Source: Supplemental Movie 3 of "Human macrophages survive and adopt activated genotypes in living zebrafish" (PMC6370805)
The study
The authors inject human monocytes, macrophages or the human monocyte cell line U937 into living zebrafish larvae, and examine the human cells and the host's innate immune cells.

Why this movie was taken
It is one of two movies with the same legend that film host neutrophils after U937 cells are injected into the hindbrain at 2 days post-fertilization; companion movies use inert polystyrene beads. The larva is mpx:GFP/flk:mCherry, anaesthetised and mounted in agarose. Green: neutrophils. Red: blood vessels. Purple/magenta: U937 cells, labelled with a dye before injection. Top panel: overview of the whole larva, with a white box marking the imaged region. Bottom panels: that region as average intensity projections of a 3D time-lapse, with brightfield on the left and fluorescence only on the right. Filming began about 1 h after injection; one image per minute for 3 h, with the clock (h:min) running from 00:00 to 03:00. Scale bars 500 µm (top) and 50 µm (bottom).

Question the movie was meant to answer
How, if at all, do the host neutrophils respond to the injected human cells in the first hours after injection?

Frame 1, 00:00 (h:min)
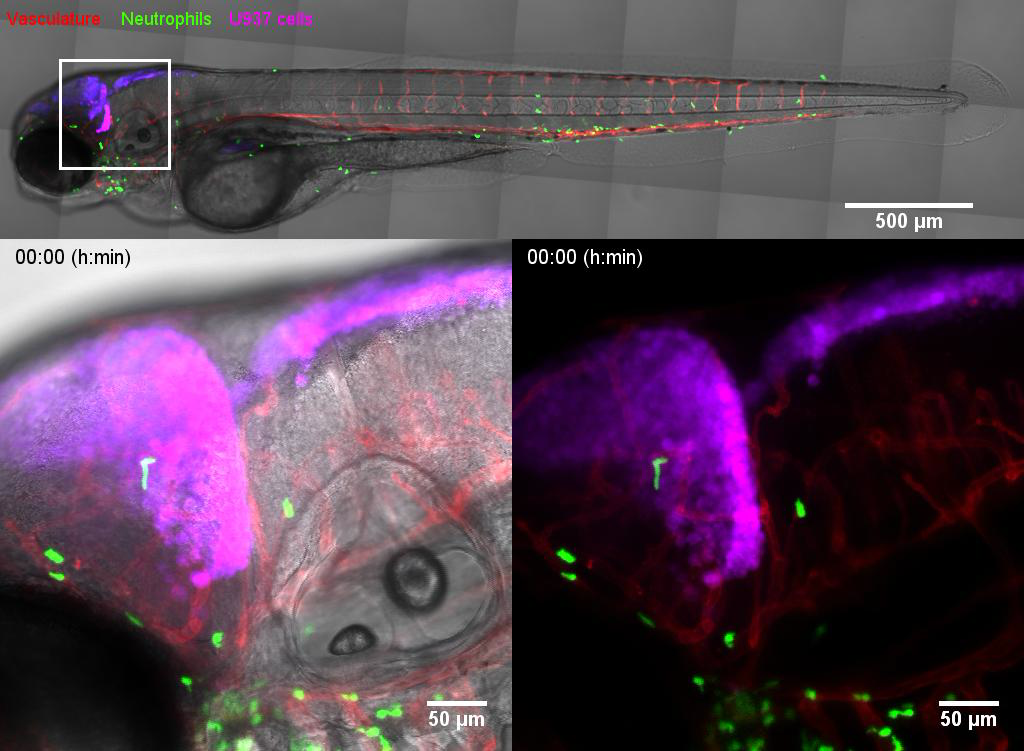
At 2 days post-fertilization the larva defends itself with innate cells alone, since mature lymphocytes have not yet developed. Its mpx:GFP neutrophils are fast amoeboid hunters that home on chemokines, oxidants and molecules leaked by damaged cells; in healthy larvae few of them enter the brain. The experiment asks whether a large load of human U937 cells draws them in. Any recruitment could also reflect the needle wound, dying cells or the sheer bulk of the graft, hence the companion bead movies. Host macrophages and microglia carry no label here, so their part is invisible.

About an hour after injection, the U937 cells have spread through the brain's fluid spaces: they form a layer under the hindbrain roof and a dense mass forward of it, probably in the midbrain ventricle, with a sharp rear border near the midbrain–hindbrain boundary. Flk:mCherry vessels run alongside. Most neutrophils remain elsewhere, in the tail's blood-forming region and in a cluster below the ear. A few lie closer: one between graft and ear, several near the eye, and one bent, elongated cell overlapping the mass. That shape suggests crawling, but the projection cannot prove contact. Recruitment is therefore slight, or just beginning.

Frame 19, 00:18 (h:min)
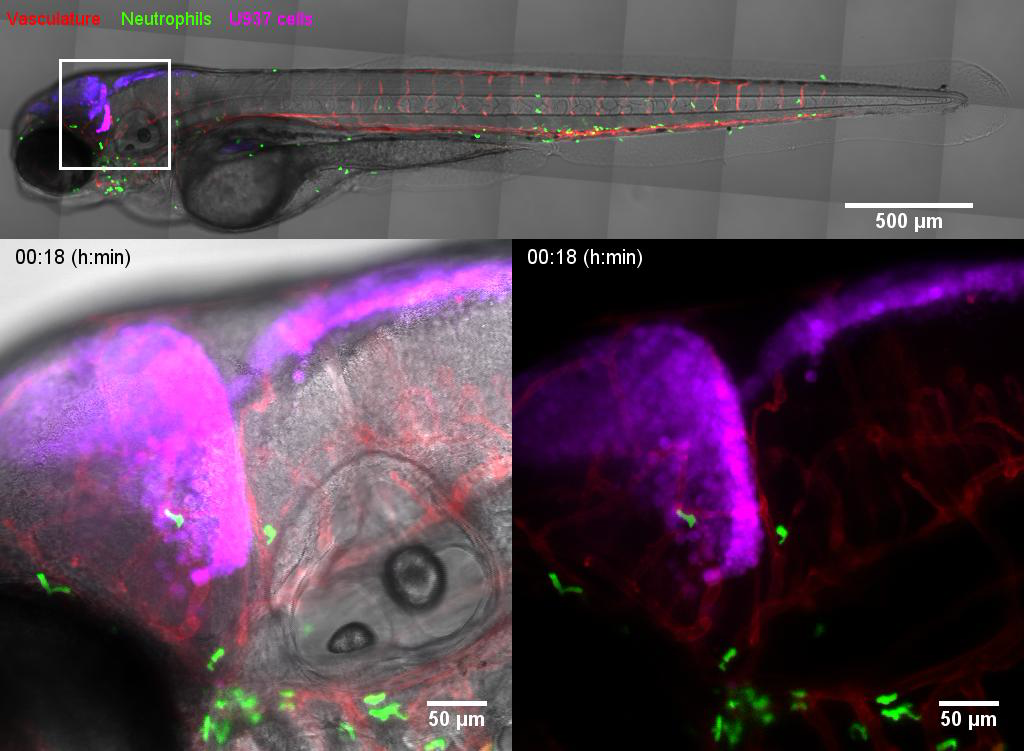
The neutrophils are patrolling actively, but they have not committed to the graft. The neutrophil between graft and ear crawls dorsally for about 6 min, reverses, covers some 50 µm in the next 6 min, then slows close to the vessels behind the dense U937 mass. Another, below the mass, stretches toward it within 3 min, then curls and retreats toward the cluster under the ear. Such reversals suggest that any attractant is weak, patchy or competing with other cues.

The neutrophil overlapping the mass repeatedly branches, bends and rounds up, confirming the crawling suspected earlier. It leaves the mass, stands roughly 20 µm clear of the scattered U937 cells at 00:07, and is back among them by 00:09. From 00:14 it moves about 45 µm rearward and ventrally inside the outline. Going out and returning could mean that a local cue draws it back, but a short random loop would look the same; it may be sampling U937 cells or tissue beside them. In neutrophils generally, actin polymerisation extends the front while myosin contraction retracts the rear.

The U937 mass keeps its outline, with no visible clearance, and no neutrophils accumulate around it. The host can therefore send mobile neutrophils here, but net recruitment remains slight.

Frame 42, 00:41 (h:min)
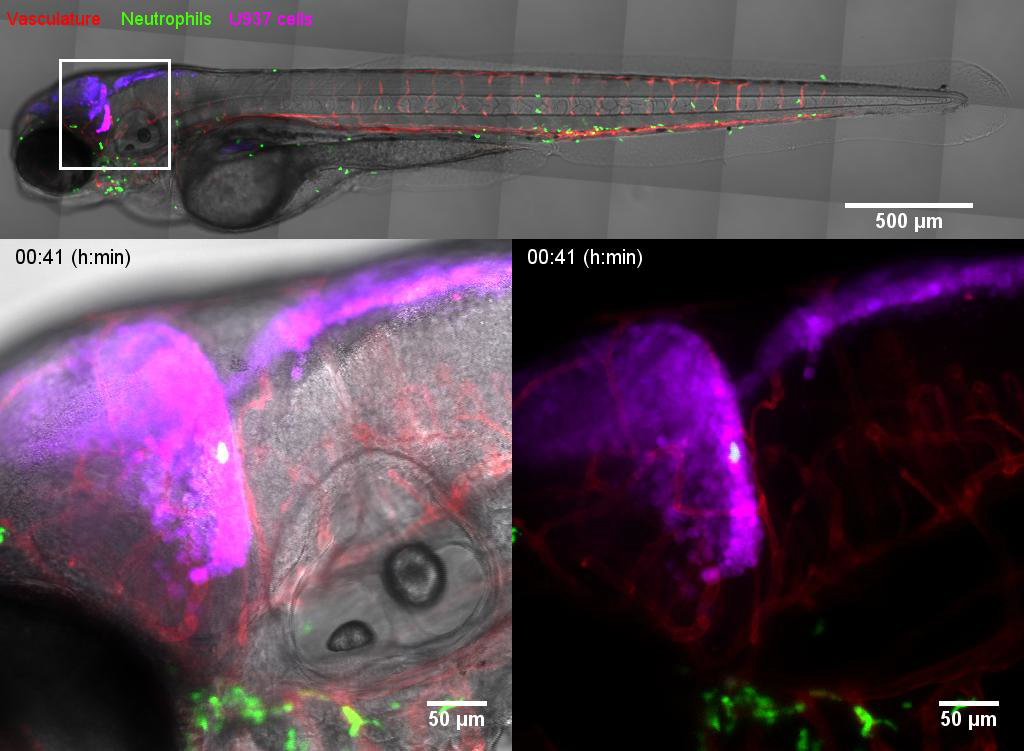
The neutrophils trade places at the graft rather than accumulating. The cell that had wandered in and out of the U937 outline leaves around 00:20, crawling forward about 90 µm in the first 8 min and reaching the tissue above the eye, where it can no longer be told apart from its neighbours. Nearly 20 min spent mostly among the U937 cells therefore did not hold it there.

The neutrophil between graft and ear does the opposite. It climbs dorsally in a burst of about 15 µm/min from 00:19 to 00:23, turns forward, and slows at the rear border of the dense mass around 00:30–00:33. It lies within the mass's outline from about 00:34, and after 00:37 it turns ventrally along the inside of the border, covering about 40 µm in 4 min. This turn fits a short-range cue from U937 cells or injured tissue, but random patrol could also produce it. GFP overlapping the dye does not show uptake, because the projection merges depths.

The ventral neutrophils keep moving below the ear without streaming toward the intact graft, so net recruitment remains slight.

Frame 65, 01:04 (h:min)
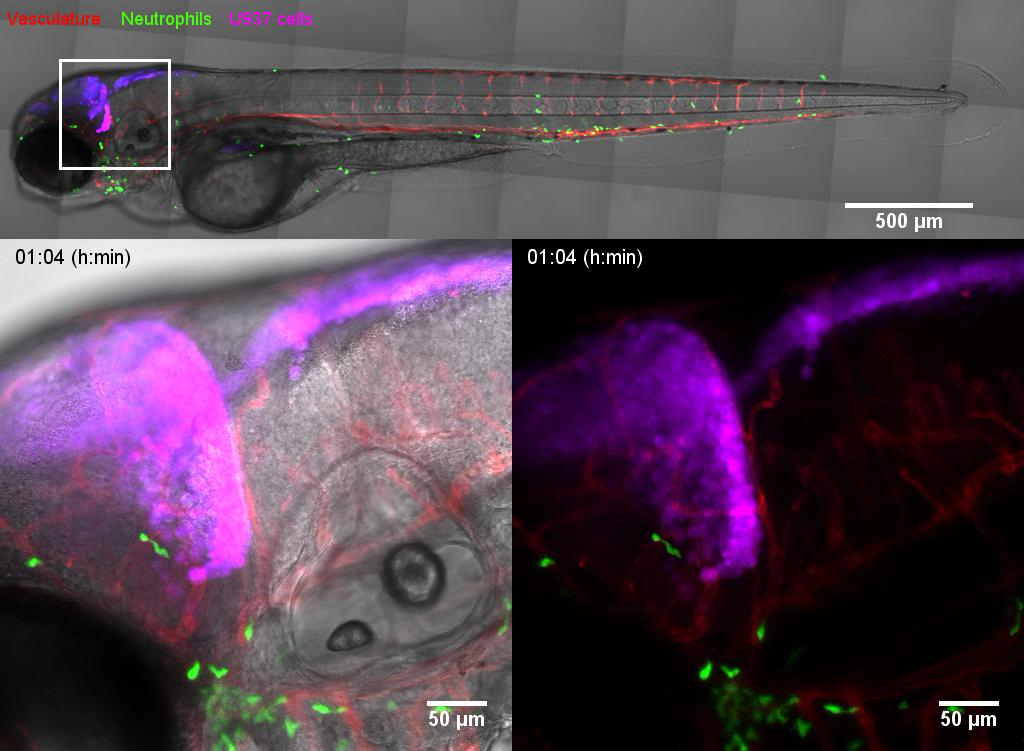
The neutrophils keep visiting the graft and leaving it. The cell inside the mass's rear border moves slightly deeper by 00:45, then comes out behind the mass by 00:49, after about 15 min within its outline. It heads ventrally beside the flk:mCherry vessels, covering about 60 µm in 3 min before slowing, and reaches the front of the ear by 01:04. This is reverse migration in the simple sense of moving away. Known causes include fading attractant, receptor desensitisation and repulsion, but undirected patrol would also suffice; at zebrafish tail wounds, dispersal of neutrophils was best described as random spreading [PMC3413999]. Vessels or tissue planes probably guide its path. Once clear of the mass it carries no more dye signal than neutrophils that never reached it, which argues against substantial uptake.

At 00:58 another neutrophil enters from the front edge of the imaged region, above the eye, and runs straight toward the graft, covering about 120 µm in 6 min. It stops at 01:03–01:04, stretched and sinuous, about 20 µm from the dense mass and 10 µm from the scattered cells. Such a run could be chemotaxis, but stopping short argues against a strong pull. A second neutrophil passes it in the opposite direction, forward along the eye. The U937 mass stays intact: there is surveillance without accumulation.

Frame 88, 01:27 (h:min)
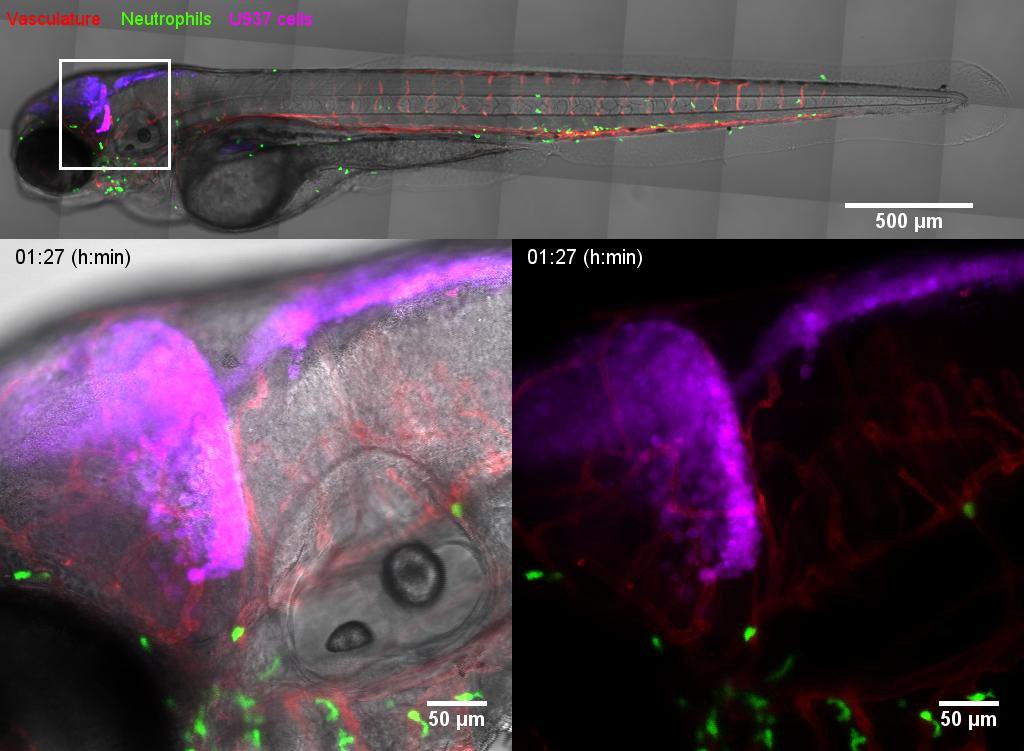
The neutrophils keep approaching the graft, and none settles there. The sinuous cell at the mass's ventral front edge turns round after 01:05 and runs back the way it came, covering about 105 µm in 4 min to the front edge of the imaged region. So a directed run toward the graft was followed within 2 min by an equally fast run away.

By 01:16 two neutrophils lie above the eye. One, probably the same cell, heads rearward again, covering about 70 µm between 01:19 and 01:23. It branches, as if testing several directions, but stays nearly 40 µm from the dense mass and continues ventrally, leaving that spot by 01:27. This return is better read as patrol along the eye than as contact with the graft.

The neutrophil behind the mass shuttles some 35 µm up and down beside the flk:mCherry vessels about three times without re-entering. The vessel or tissue plane may confine it, and any graft signal reaching it seems too weak to impose a direction.

Another neutrophil stays rounded beside vessels above the rear of the ear from 01:12 onward, so pausing is not specific to the graft. The ventral neutrophils regroup and disperse below the ear. The U937 mass remains intact, which argues against rapid neutrophil-driven clearance.

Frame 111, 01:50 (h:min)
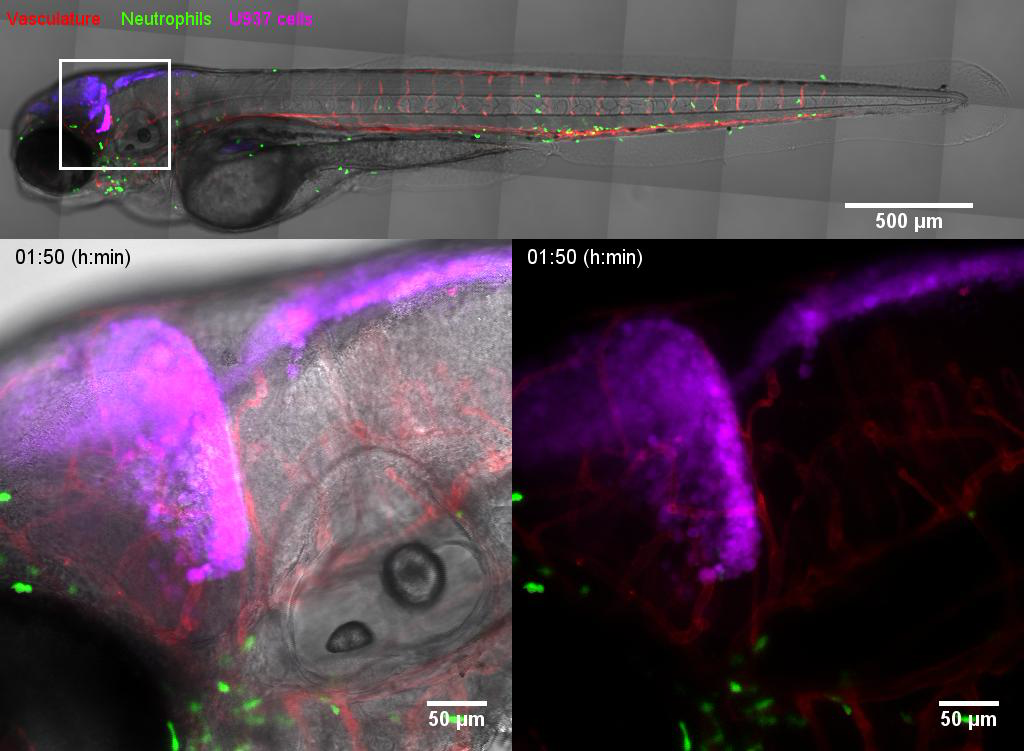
Neutrophils now move in a loose group past the graft, while one of them slips into it from below. By 01:35–01:38 several are strung along the tissue bordering the top of the eye and moving forward, probably following a shared tissue plane, vessel or cue. Neutrophils elsewhere can relay attraction through LTB4, yet a true swarm would converge and persist, and this string has thinned to a few cells by 01:50.

One branched neutrophil leaves the line at 01:38 and climbs about 50 µm by 01:42. It comes within about 20–30 µm of the U937 cells, then turns forward, covers about 70 µm in 4 min, and appears to be leaving the imaged region by 01:50.

A dimmer neutrophil, probably deeper, makes the real contact candidate. It leaves the ventral group around 01:46, climbs about 45 µm in 3 min to the mass's ventral tip, and at 01:50 its faint signal lies inside that tip. The climb fits attraction from close range, though one cell cannot separate this from chance.

The neutrophil resting beside the vessels above the rear of the ear fades abruptly at 01:32, but a small spot remains in place, so it has probably sunk partly out of the imaged depth. The U937 mass is unchanged: one neutrophil enters, and none builds up.

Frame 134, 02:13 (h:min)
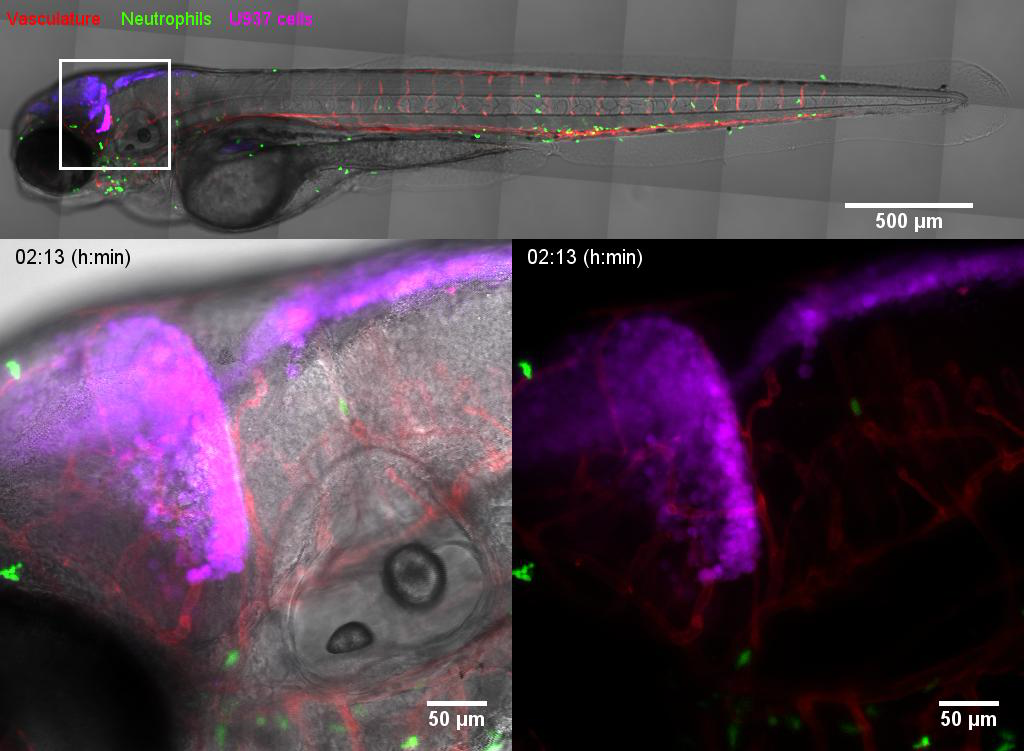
A neutrophil now crosses the graft's territory and lingers, but it is not retained. The dim cell that entered at the ventral tip climbs through the mass, emerging brightly among the scattered U937 cells at 01:53–01:54, as if rising toward the imaged surface; from tip to this upper position it covers nearly 90 µm in 5 min. It branches and stays almost in place from 01:57 to 02:00, leaves at 02:01, and crawls forward at about 12 µm/min to the front edge of the imaged region. It spent roughly 12 min within the outline. Clear of the U937 cells, it carries no more dye than neutrophils that never reached them, which again argues against substantial uptake. Its exit could reflect lost attraction or simply persistent motility.

Meanwhile another neutrophil climbs about 100 µm along the front edge of the imaged region from 01:54 to 02:06, crossing the faint forward part of the graft, drops out of view, and probably reappears by 02:13. Behind the graft, one appears at 02:08 and crawls forward and dorsally beside hindbrain vessels, covering about 85 µm in 5 min. It slows to about 4 µm/min by 02:13, still about 50 µm from the roof layer of U937 cells, so attraction is unproven.

Below, neutrophils string along the eye around 01:58, then thin out. The U937 mass remains intact.

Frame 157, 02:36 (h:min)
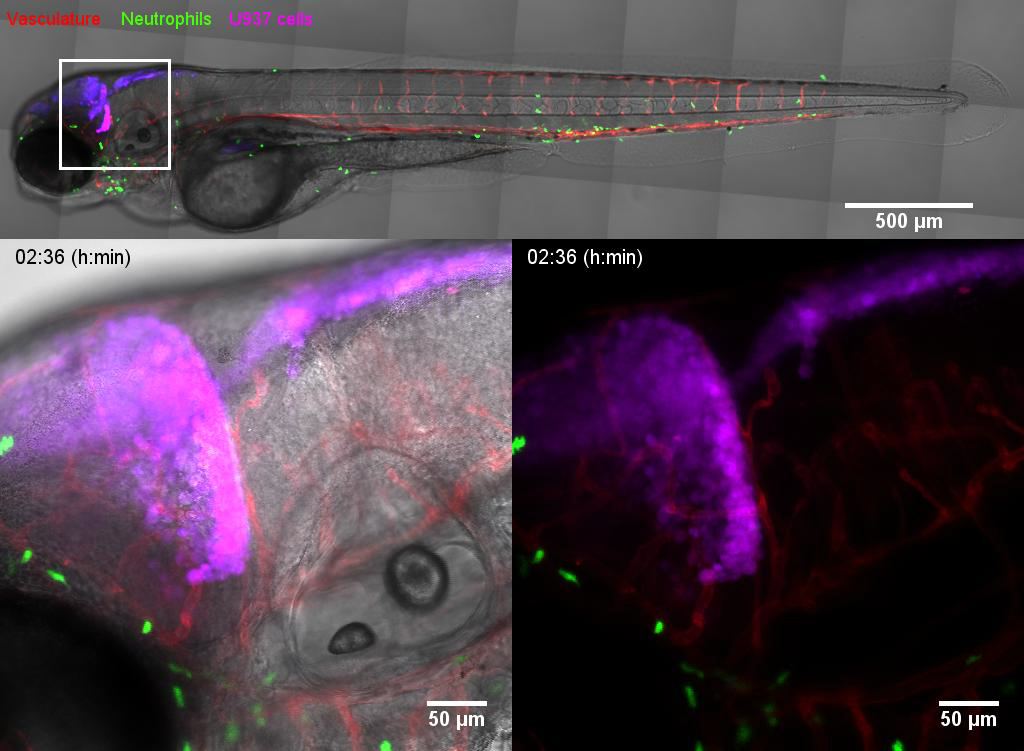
A neutrophil enters the graft and this time stays, although still only one. From the front edge of the imaged region an elongated neutrophil crawls rearward about 45 µm by 02:21. What is probably the same cell then covers nearly 80 µm in 3 min and reaches the scattered U937 cells by 02:24, stretched toward the dense mass. That fast, directed run could be chemotaxis. Its signal then weakens, probably because it moves deeper, but it continues across the mass, crossing another 50 µm or so by 02:29. From then to 02:36 a faint neutrophil shifts only slightly just inside the rear border. Staying there for several minutes fits a local cue or a physical barrier at the border; whether it touches U937 cells cannot be seen in the projection.

The hindbrain neutrophil heading for the roof layer turns back after 02:13, retreats about 35 µm beside the vessels and is gone by 02:17, which weakens the case for attraction there.

From 02:24, neutrophils gather between eye and ear. By 02:32–02:36 several line the top of the eye: one rests in place, while another runs forward about 25 µm in 2 min and then doubles back. This recurring route suggests that tissue planes channel patrol past the intact graft.

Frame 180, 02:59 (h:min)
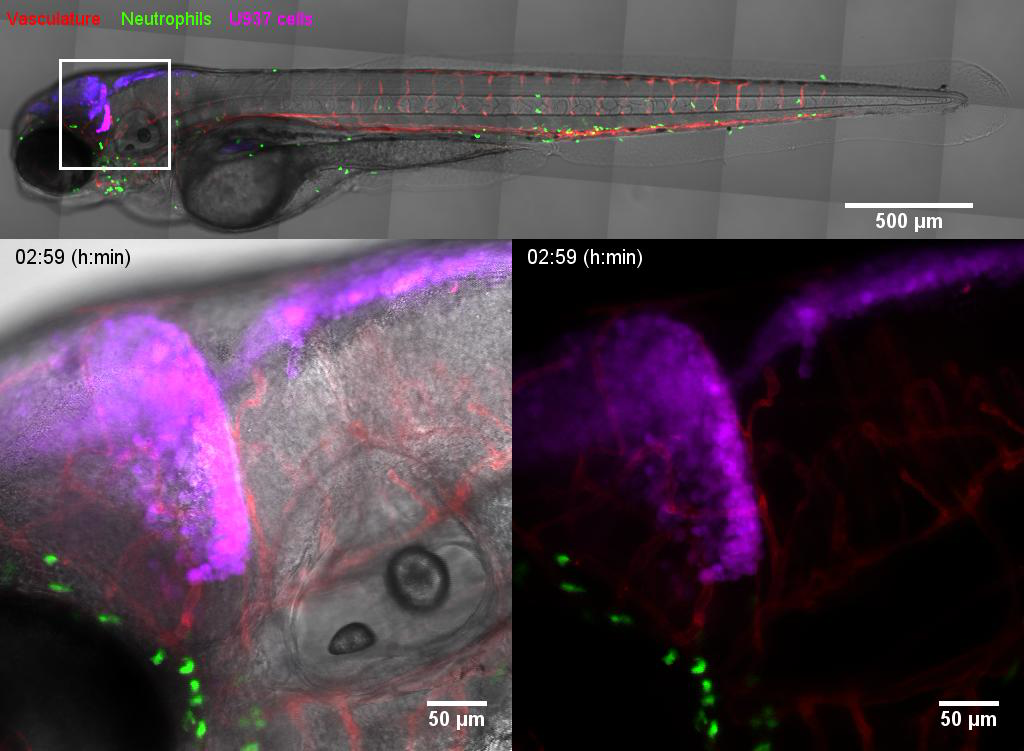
The graft's long visitor leaves, and the neutrophils nearby organise into a transient file that skirts the eye without converging on the U937 cells. The faint neutrophil inside the mass's rear border holds there until about 02:40. It then fades, and what is probably the same cell comes out at the ventral tip by 02:44 and drops below and behind the mass by 02:47. It had stayed nearly 20 min, so the graft can delay a neutrophil without keeping it.

A brighter neutrophil at the graft's faint front edge branches and crawls ventrally about 50 µm by 02:40. It swings rearward toward the dense mass until 02:42, then turns forward and leaves the imaged region by about 02:46.

By 02:51 neutrophils lie in separate groups above and behind the eye, and by 02:55 about eight form one spaced line, the group behind the eye having fanned out along the border. By 02:59 three lie above the eye and five or six behind it. The cells move nearly as far in a minute as the gap between them, so the file's net direction cannot be read. Single file suggests a confined tissue path, perhaps with neighbours following or signalling to each other; LTB4 relay remains a guess. The U937 mass is still intact, with no neutrophil seen inside it at 02:59.

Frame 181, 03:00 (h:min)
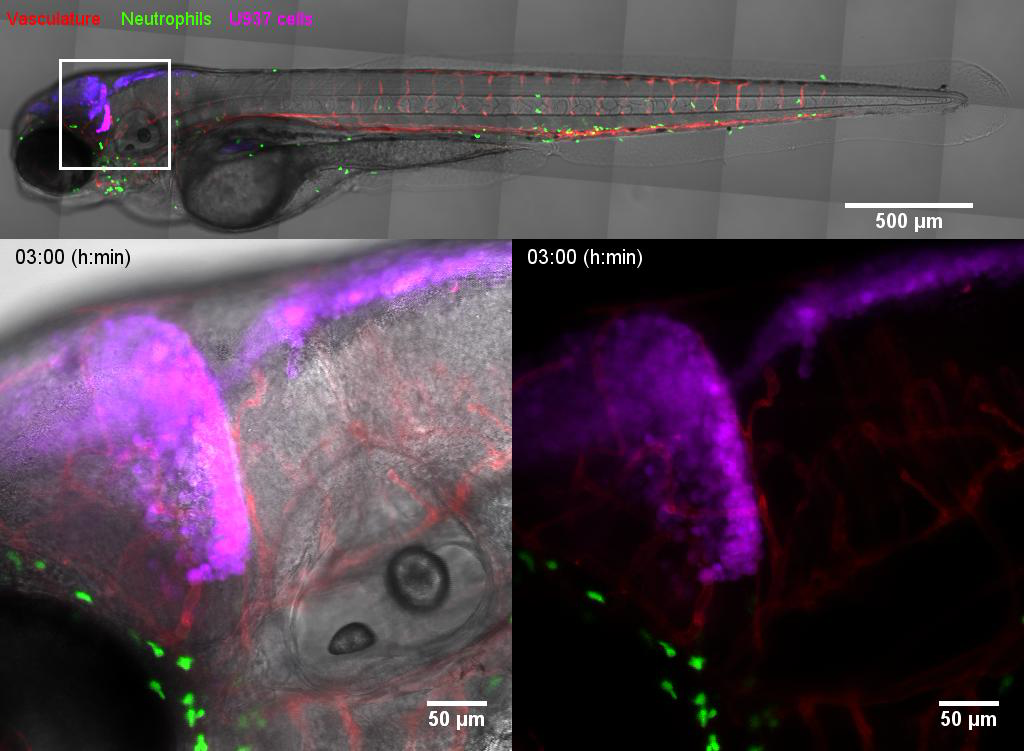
The neutrophils are still travelling along the edge of the eye when filming ends, and none is seen turning toward the U937 cells. In this last minute the three neutrophils above the eye are replaced by three similarly spaced cells farther forward. If they are the same cells, the group crawled forward together at roughly 25–30 µm/min, which is fast, and one-minute sampling leaves the matches uncertain. The neutrophils behind the eye shift only slightly, apart from one that appears over the eye's rear margin, probably from the neighbouring file or another depth.

Such collective forward movement would fit a shared tissue path or cue, and the file still runs from above the eye to behind it, so it has not been seen to end.

The U937 mass is unchanged. The nearest sharply seen neutrophils are about 70 µm below its tip; a fainter signal just below the mass's rear corner is probably one more, out of focus. The movie therefore closes with mobile neutrophils nearby but no net accumulation on the graft.

